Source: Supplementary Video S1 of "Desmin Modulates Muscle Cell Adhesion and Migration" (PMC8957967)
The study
The authors ask whether desmin, the muscle-specific intermediate filament protein, has a role in muscle cell adhesion and migration. They compare satellite cells (muscle stem cells) extracted from leg muscles of 1-month-old wild-type mice, mice lacking desmin, and mice carrying the desmin mutation p.R405W.

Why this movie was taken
It is one of three films, one per genotype, of cells moving freely on laminin. From the file number and the text this should be the wild-type film; no label in the frames confirms the genotype. Cells were plated on laminin-coated 96-well plates 24 h earlier, with medium renewed 2 h before filming, and kept at 37°C and 5% CO2. Single-panel bright-field images, no fluorescent marker; no directional cue was applied. The methods give one image every 7 min; the file has 49 frames and no printed clock, so total duration is not confirmed. Scale bar 50 µm.

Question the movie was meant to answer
How do individual satellite cells behave on laminin over time: do they move, how far and how fast, and do they keep a direction?

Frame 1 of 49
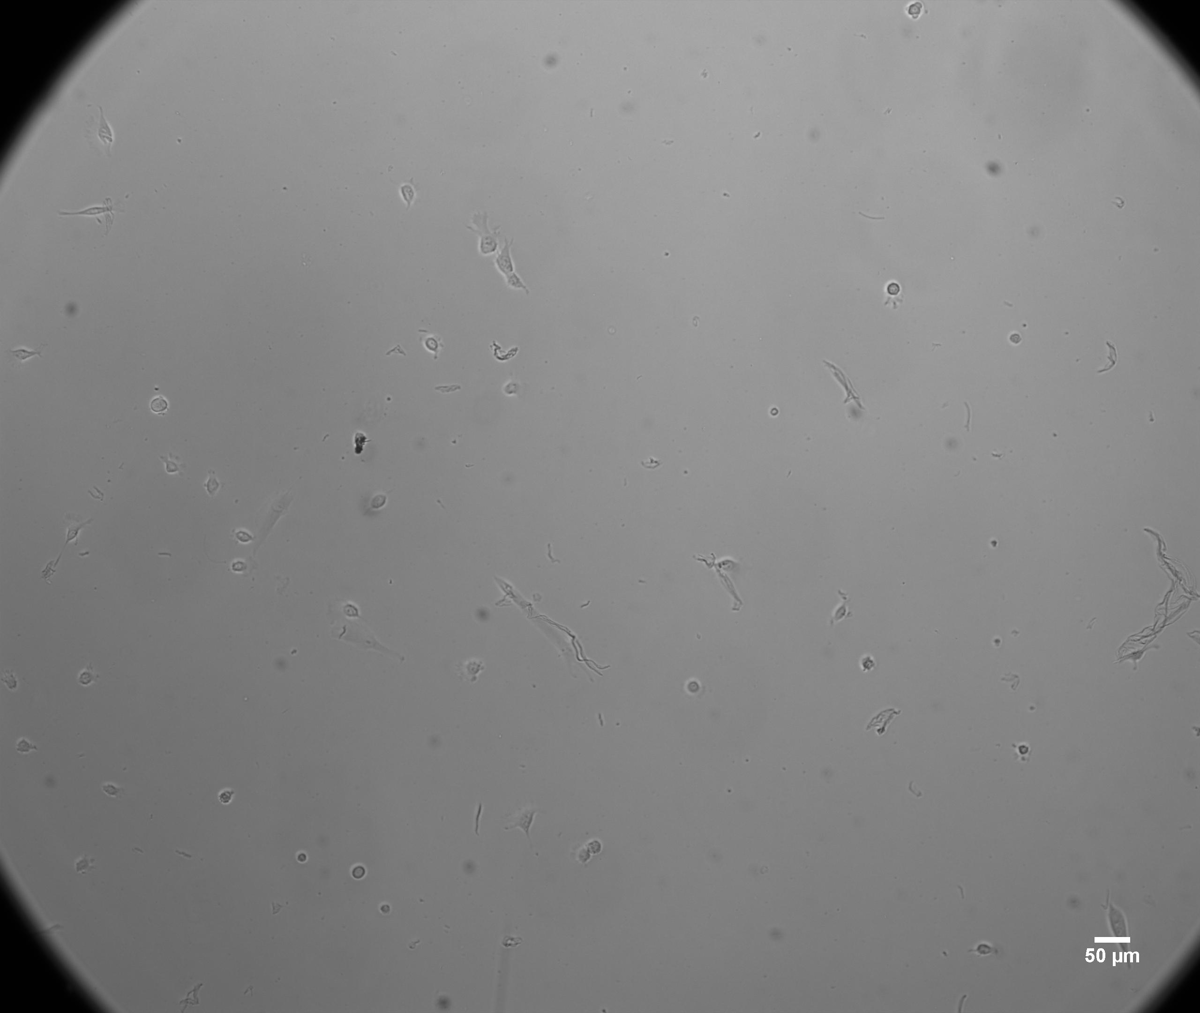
These are satellite cells, the stem cells that sit between a muscle fibre and its laminin-rich basal lamina and that, after injury, activate, migrate and fuse to repair the fibre. Here they have been taken out of leg muscle and left for a day on laminin, which muscle cells are known to grip mainly through integrins such as α7β1. To crawl, a cell must push out an actin-driven protrusion, anchor it, pull its body forward by myosin contraction and release its rear. Desmin filaments might influence this by linking the nucleus and cytoskeleton to adhesion sites. This film, probably the wild-type one, gives the baseline, and with no imposed cue any direction a cell keeps must come from its own polarity.

The population is sparse and at mixed stages of adhesion. Many cells have compact bodies, roughly 20–30 µm across, with short protrusions around the edge; some are still round and smooth, so weakly attached or perhaps dying. A few have polarised, including a thin, spread cell drawn into a long tapering tail and spindle cells with processes at their ends. Most cells have free laminin around them. The wrinkled strands and short rods are probably fibre remnants from the extraction. Movement cannot be judged yet.

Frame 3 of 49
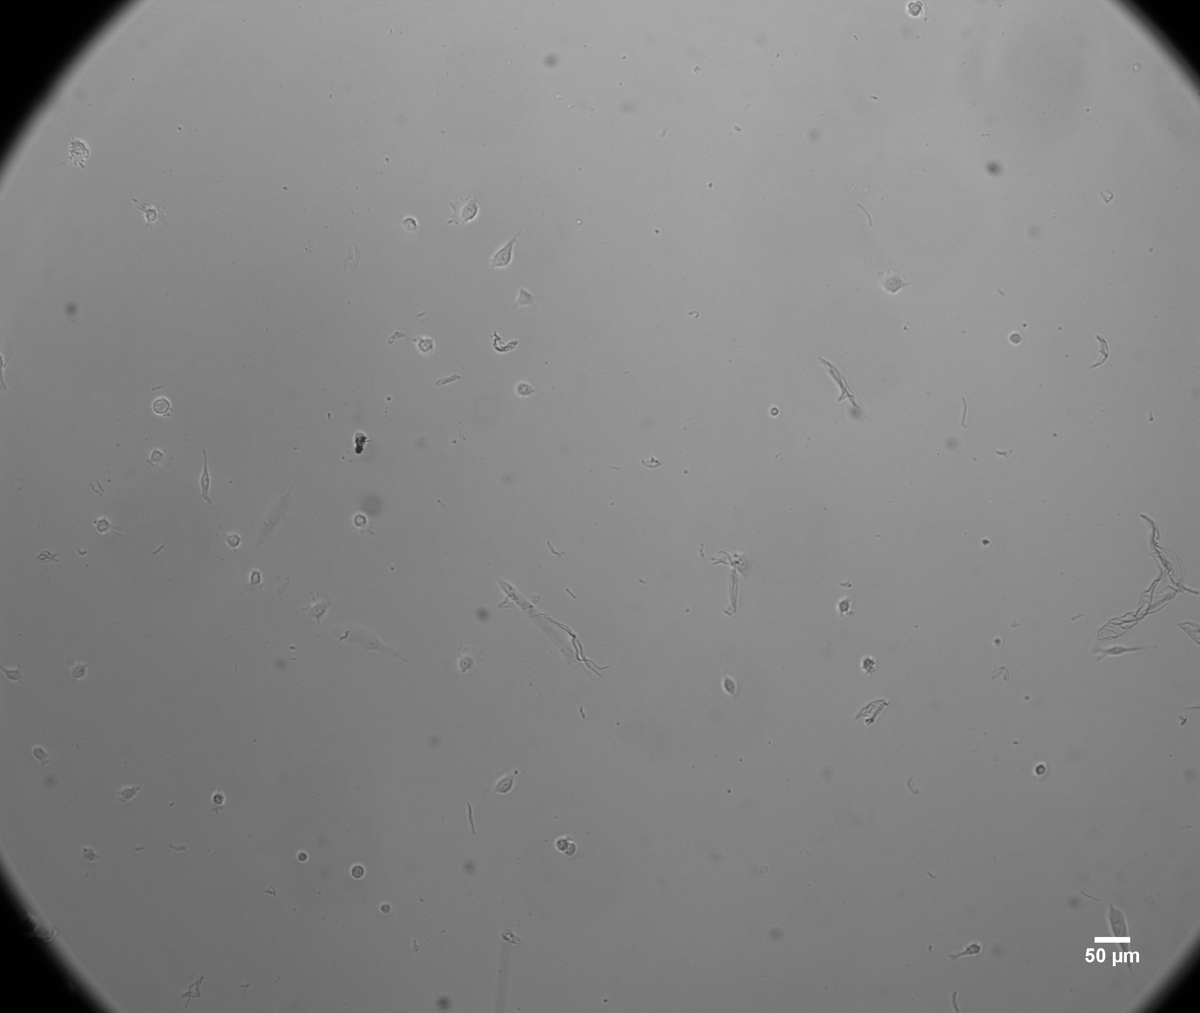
The adherent satellite cells are already migrating, each on its own course, so many are past initial attachment. The touching trio separates: the leading cell moves about 50 µm away, roughly 3–4 µm/min if the 7-min interval holds. Neighbours travel in different directions while several smooth round cells stay put, so neither stage drift nor a shared cue explains the movement.

The crawling is tied to rapid shape cycling. One spindle cell shortens into a compact body as it advances; another star-shaped cell rounds up, then reappears displaced and teardrop-shaped. These changes fit actin-driven extension followed by adhesion release and myosin contraction, though none of these molecules is visible here. Quick adhesion turnover would let cells move far without spreading fully.

By contrast, the thin, tapered cells barely move; a compact cell beside one simply leaves it, so extensive spreading probably means stronger anchorage. One smooth round cell has now flattened, so roundness alone does not mark dying cells. Two intervals are too few to judge persistence.

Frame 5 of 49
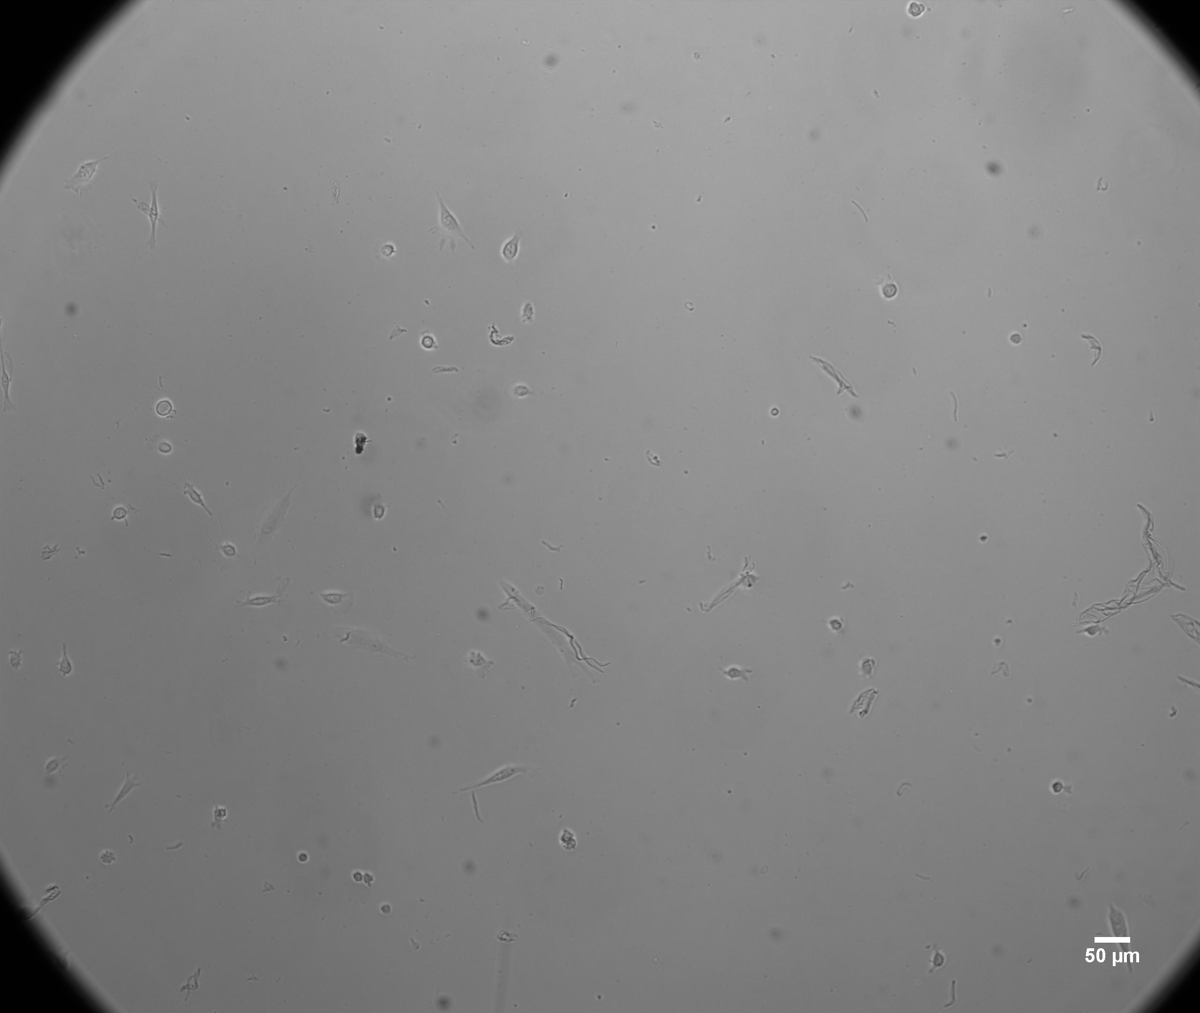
At least one of these satellite cells appears to be dividing, so the population is cycling as well as crawling. A smooth, round cell, stationary at frame 3, becomes two smaller touching bodies by frame 4, and the pair remains side by side at frame 5. That fits mitotic rounding followed by cytokinesis; two intact, similar-sized bodies make death by fragmentation less likely. So the first note's reading of smooth round cells as weakly attached or dying missed a third possibility, mitosis.

Elsewhere, cells lengthen from compact or star shapes into spindles. One teardrop cell stretches to about 100 µm, while another rounds up at frame 4 and is spread and pointed one interval later. Other cells do the reverse: the spindle beside the fibre remnant pulls in its long process, and a polygonal cell rounds up and stays round. Protrusion and contraction therefore seem to alternate independently in each cell, probably through actin and myosin. The two thin, tapered cells remain almost fixed, supporting stronger anchorage.

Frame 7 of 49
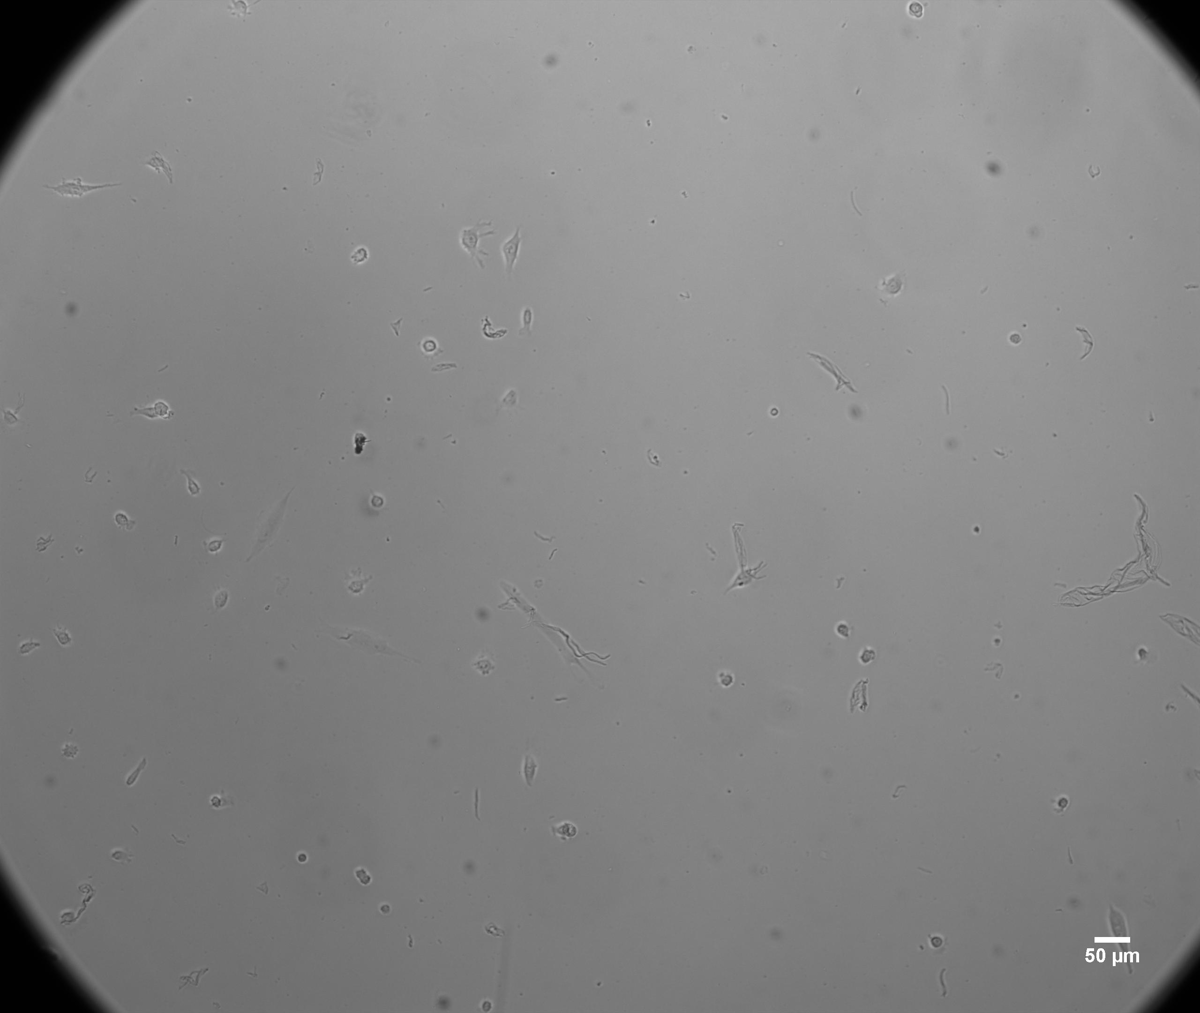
The satellite cells' paths now begin to diverge in persistence, as expected when polarity is set within each cell. One cell leaves the branched fibre remnant and heads the same way in both intervals, covering about 80 µm, or 5–6 µm/min at the nominal interval. Another compact cell advances, then doubles back and rounds.

Retraction may be a chance to reset polarity: the spindle beside the short fibre remnant collapses from about 100 µm to a teardrop, then lengthens along a steeply different axis. A triangular cell similarly rounds and re-extends several branches. These sequences fit myosin-driven contraction followed by actin-driven protrusion.

Another cell stays attached to a fibre fragment that swings around it, perhaps pulled by the cell, though loose debris can also shift. The presumed daughter pair remains touching but unspread, now as one bilobed body, so division is still probable rather than proven. The two thin, tapered cells stay anchored.

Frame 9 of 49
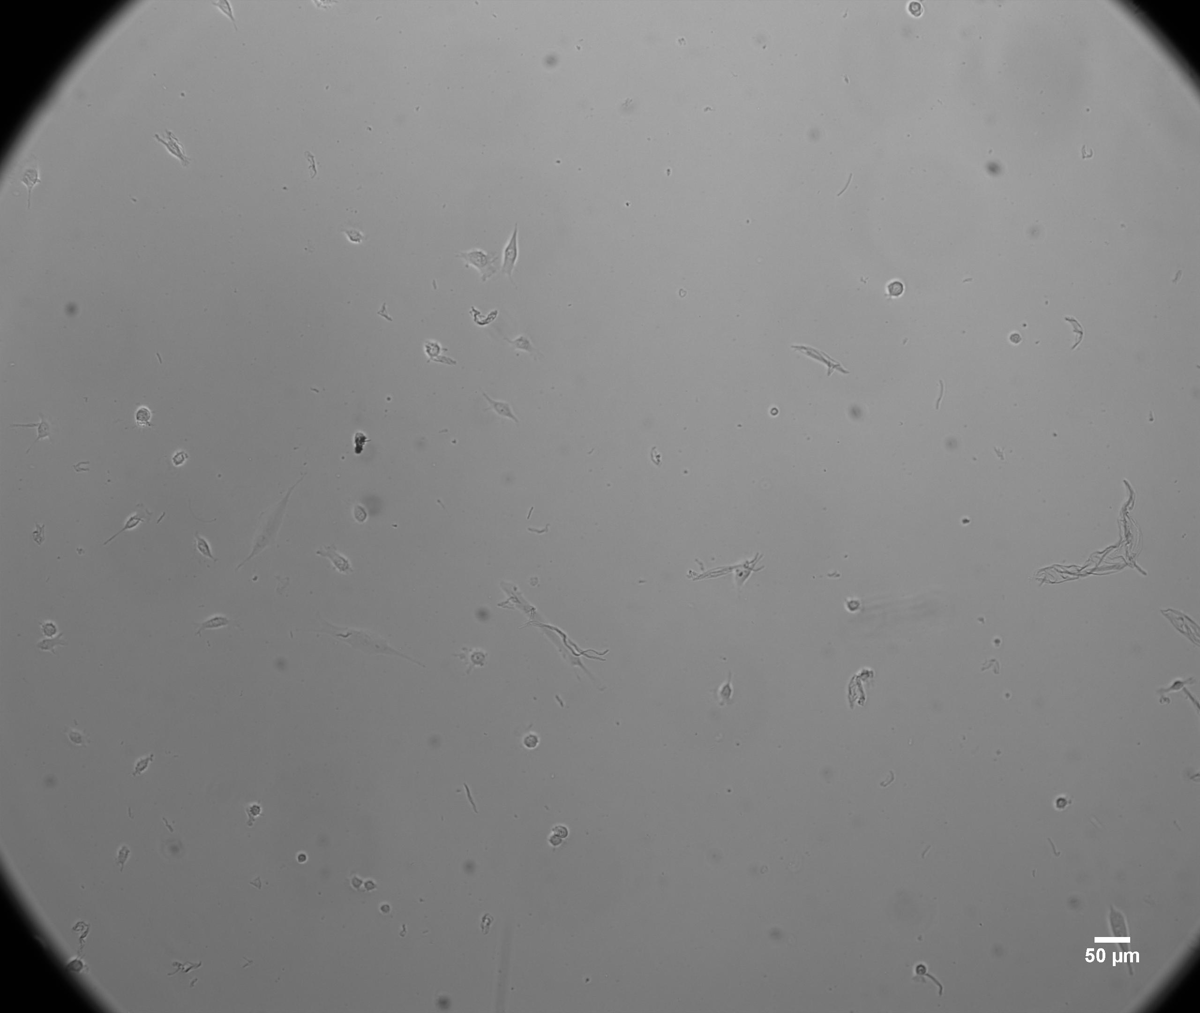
Several satellite cells crawl onto fibre remnants, so the laminin is not their only foothold. One compact cell travels about 60 µm in two intervals (roughly 4–5 µm/min at the nominal rate) and spreads branches over a nearly fixed rod. Another joins a thick wrinkled fragment, and a third reaches the end of a curved rod. The remnants may offer residual matrix to grip, but chance encounters would look the same, and other debris is drifting.

The polarity-reset idea gains support: a long spindle near the field edge rounds up with short spikes, then reappears displaced with a long process almost perpendicular to its former axis. A star-shaped cell polarises and advances about 40 µm, while two neighbours meet and stay in contact.

The presumed daughters are again two distinct bodies, strengthening the division reading. Another spindle becomes smooth and round within one interval; mitotic rounding or contraction could explain it. The two thin, tapered cells hold their ground.

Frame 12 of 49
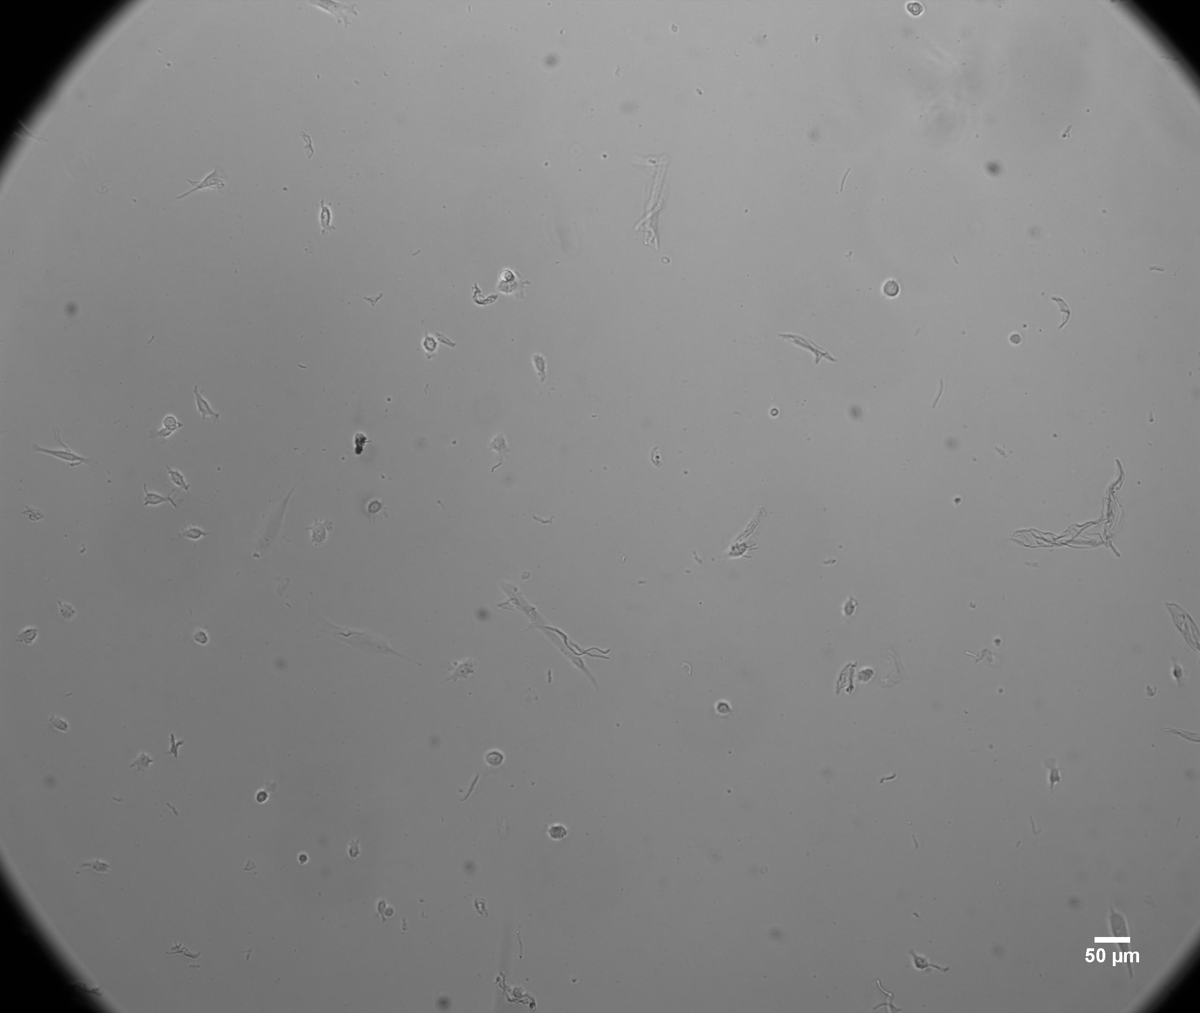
The satellite cells are dividing and dispersing as well as crawling. The touching pair that best matches the presumed daughters separates by about 90 µm, and both bodies begin to elongate. This makes cell death unlikely and suggests that sisters can regain motility soon after division. A second division is probable, but less clear. A smooth round cell and the compact neighbour that had crawled up to it overlap at frame 9; by frame 11 three bodies lie there, and by frame 12 one has left as a spindle. One of the two probably divided, though the overlap hides which, and the departing spindle may simply be the neighbour.

The elongated cell near the field edge rounds, then spreads again with a trailing process, advancing about 70 µm (roughly 3 µm/min at the nominal interval) on much the same course. This qualifies my reset idea: rounding permits a turn but need not erase direction.

Of two spread neighbours that meet, one rounds and comes to lie partly over the other, which stays spread; this shows contact, not fusion. A large loose strand drifts across the field, so fibre movement alone cannot demonstrate cellular pulling. The two thin, tapered cells remain anchored.

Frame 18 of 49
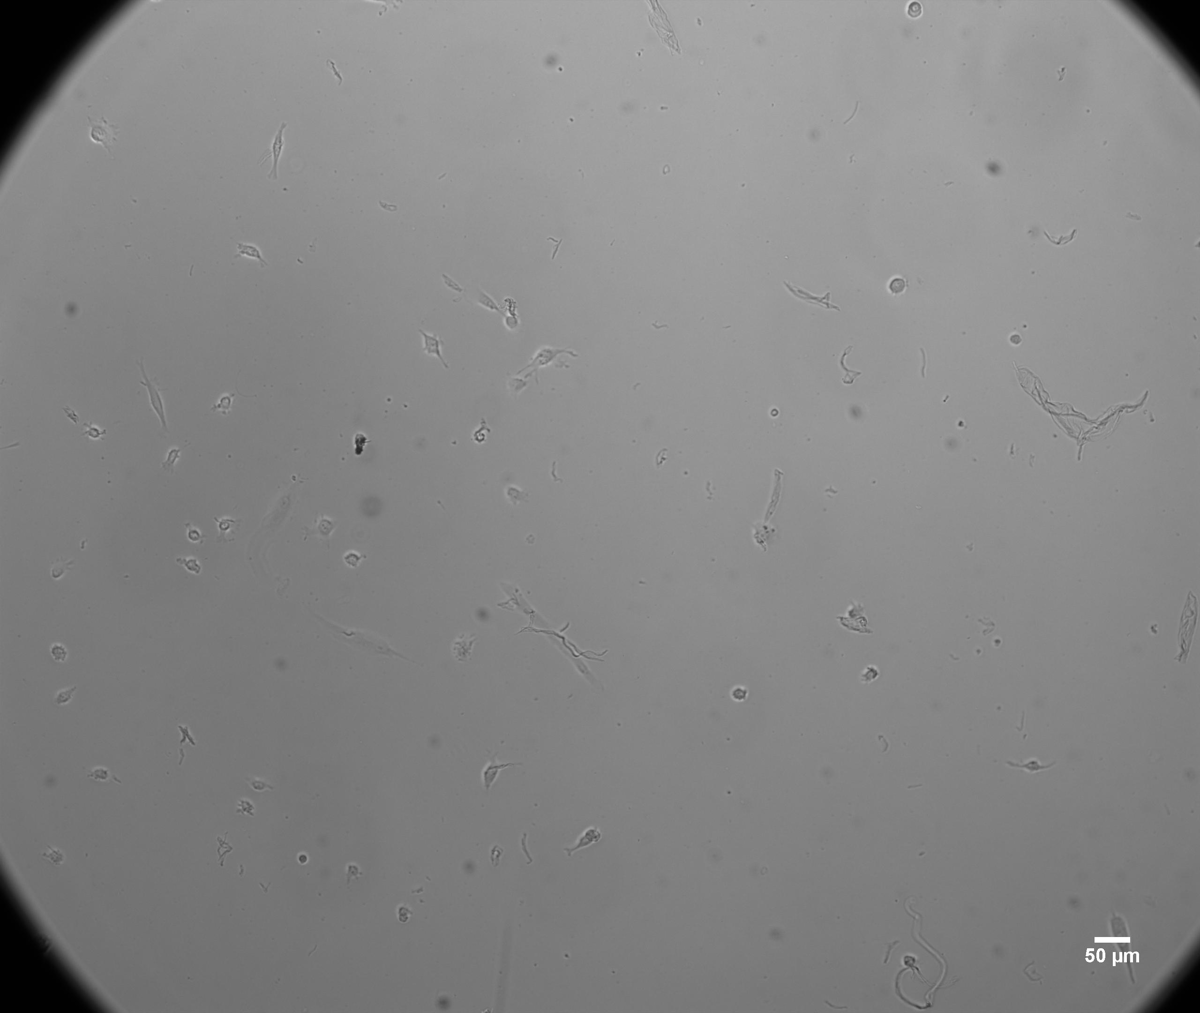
The satellite cells now show runs of directed crawling that neighbours do not share, supporting polarity set within each cell. Two neighbours cross in opposite directions, each covering about 110 µm net, or 2.5–3 µm/min at the nominal interval. One stays nearly still for two intervals before its run, so pauses pull its average below the bursts of 4–6 µm/min seen earlier. A third cell enters at the field edge, then slows as it broadens and sprouts spikes, probably gaining adhesion.

Another division is probable: a compact cell in the lower part of the field, smooth and round at frame 12, becomes lobed, shows two bodies by frame 17 and two cells about 35 µm apart by frame 18, with no incoming cell seen. Rounding is not always division, though. One round cell becomes oval, then extends long branches almost where it sat, with no sister visible. The round body left in the earlier three-body cluster parts from its companion and stretches into a spindle over 100 µm long. Another stays round throughout, only briefly forming small points, so it is probably alive but poorly anchored.

The cell gripping a rod stays attached while the pair shifts and swings; nearby debris also turns, so pulling remains a guess. The thin, tapered cells adjust their ends but scarcely travel.

